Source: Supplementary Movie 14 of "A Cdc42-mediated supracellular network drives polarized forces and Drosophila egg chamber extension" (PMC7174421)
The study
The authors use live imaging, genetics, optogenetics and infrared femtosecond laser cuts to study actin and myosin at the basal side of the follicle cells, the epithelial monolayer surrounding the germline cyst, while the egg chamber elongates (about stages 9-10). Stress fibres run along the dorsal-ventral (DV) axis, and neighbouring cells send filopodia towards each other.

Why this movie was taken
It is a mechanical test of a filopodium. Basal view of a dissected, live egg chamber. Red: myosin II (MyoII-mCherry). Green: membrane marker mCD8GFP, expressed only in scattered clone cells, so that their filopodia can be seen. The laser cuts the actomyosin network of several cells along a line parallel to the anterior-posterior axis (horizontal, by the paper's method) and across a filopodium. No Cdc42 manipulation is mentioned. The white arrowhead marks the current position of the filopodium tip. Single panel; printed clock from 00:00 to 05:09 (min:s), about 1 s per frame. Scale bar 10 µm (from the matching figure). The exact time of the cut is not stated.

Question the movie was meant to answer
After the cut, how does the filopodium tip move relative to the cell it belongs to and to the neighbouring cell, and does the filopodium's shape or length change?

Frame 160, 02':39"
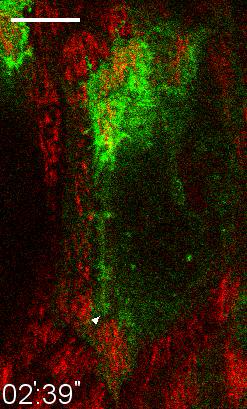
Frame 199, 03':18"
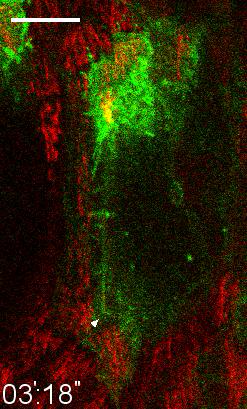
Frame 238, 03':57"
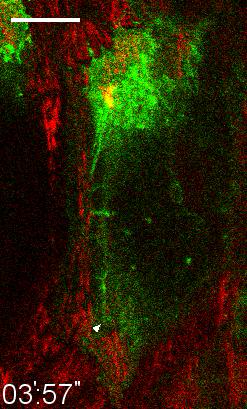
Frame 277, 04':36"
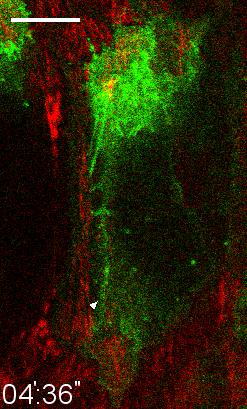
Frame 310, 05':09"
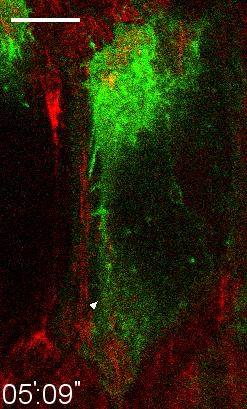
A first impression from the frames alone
The fixed membrane points line up beside one new myosin cable in the narrow neighbour. Seen: the end of the leftover spike and one end of the short bar across the strand lie against the thin DV-aligned MyoII strands rebuilt in the narrow neighbour, and from about 03:49 so does a small side twig between them. These contacts stay almost still while the clone body retreats several micrometres, and the narrow cell's cable spans the gap without visibly shortening. Inference: the spike, twig and bar may be held laterally by this neighbour, a third explanation besides basement-membrane attachment or laser-pinned membrane. Alignment alone does not prove contact.

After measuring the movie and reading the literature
Leftover membrane beside a new cable: holder unknown
After a laser cut, three bits of a retreating cell's membrane stay beside a myosin cable rebuilt in the next cell; they move within about 2 pixels of that cable while the cell retreats and drift from it later, so the movie cannot show whether the neighbour, the tissue underneath or laser damage holds them.

The test that would decide this, cutting only the rebuilt cable or marking matrix and cadherin contacts, cannot be run on these movies. What can be measured is motion, in one cell of one movie, and it is divided.

After the cut a labelled follicle cell draws back and leaves a spike, a twig and a short bar on its left flank. A narrow neighbour rebuilds a myosin cable beside them. All are real in averaged frames. The twig appears earlier than reported, by about 2:40; the cable lengthens by about 18%; and only the bar, 1 of 3 points, visibly touches myosin, since the spike starts about 2.5 µm away.

I first pooled the late frames and read the points as slipping past the cable. Splitting by phase changes that. While the clone front retreats, 3 of 3 points stay within 2.1 pixels (0.3 µm) per phase of the cable beside them. The twig also differs from a membrane loop at nearly the same row on the far side, which hardly moves. This favours the neighbour. After the retreat the cable slides 3.4-3.6 pixels past the bar; spike and twig differ by about 2 pixels, too little to weigh heavily. Spike tracking itself is method-dependent. The bar follows one distant dot closely, but three other dots move, so that is no proof of a fixed background.

The bar has an ordinary candidate cause. Displacements at the cut place the laser band at rows 210-224 and the bar lies at 212-215; twig and spike lie outside. In Movie 11, 2 of 3 borders measured are brightest on or just below the laser-spot row, with no cable beside them; the third is not. In the present movie that row is faint away from the bar. Laser pinning is therefore inferred.

I put about 55% on membrane held from below or at the cut band, aligned with the cable because both follow one border. The neighbour's unlabelled membrane or cortex gets about 25% and its cable about 15%.

Movies 8, 11, 12 and 13 end too early to test a rebuilt cable. The paper uses Fig. 7i for the filopodium tip only, suggests cadherin anchoring and leaves the matrix open; I found no mention of these points in the supplement passages searched. Focal adhesions at both ends of such fibres are published. What remains new is a description of flank remnants beside a rebuilt cable, with cause unknown.

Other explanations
1. Held by the neighbour's MyoII cable (first reader), about 15%. For: 3 of 3 points within 2.1 px of it per phase during the retreat; twig differs from the right loop; bar touches a punctum; spike gap narrows. Against: bar parts by 3.4-3.6 px later; spike starts 2.5 µm away.
2. Held by the neighbour's lateral membrane or cortex, for example E-cadherin, about 25%. For: same co-movement; all three points on the shared flank; the paper shows E-cadherin along these filopodia. Against: the bar also reaches away from that cell. Nothing marks this membrane, and slip against MyoII does not exclude it.
3. Basal adhesion for all three, no laser role: inside the best reading. Published stress fibres here are linked to focal adhesions at both ends. Not separable here.
4. Shared geometry or displacement: a long DV cable lies beside anything on that border, and neighbouring tissue may move alike without a hold. Contributes; the right loop is one distant control only, and the left-cell control failed.
5. Drift or repeated frames: not supported.

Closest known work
PMC7174421 (source, opened) is nearest: same movie, filopodium tip coupled to a neighbouring cortex. What is left as new is only the description of flank remnants beside a rebuilt cable, in one cell, without a cause.
PMC7263567 (opened, passages): integrins, basal stress fibres and UV border cuts followed for 15 s in follicle cells; no membrane remnants beside a rebuilt cable in the passages read.
PMC11001887 (opened, passages): stress fibres linked to focal adhesions at both ends, and laser cuts; no pinned membrane in the passages read.
PMC6918751 (not opened, search result): integrins in egg chamber morphogenesis.
Retraction fibres on adhesions are established knowledge.

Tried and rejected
My first version called the cable-hold idea unsupported from slip over frames 176-310 pooled. Splitting by phase showed that 3 of 3 points stay near the cable during the retreat and that the clear bar slip comes later; withdrawn. Also withdrawn: twig slip of 5-6 px (phase C gives 1.9-2.4) and dot1 as proof of a fixed background (dots 2-4 move).
Spike tracking disagrees between methods: -12.4, -2, -7.5 px (B plus C).
Left-cell MyoII as a row-matched control: shifts of -13 to -23 px reach the tracker's per-step limit in places, not used.
First 2D script stopped with an error. Regular laser spots in this movie: only weak, scattered peaks. Two-colour speck detection in Movies 11 and 12: too many peaks. Movie 11 pre-cut peak counts are noise-dominated.

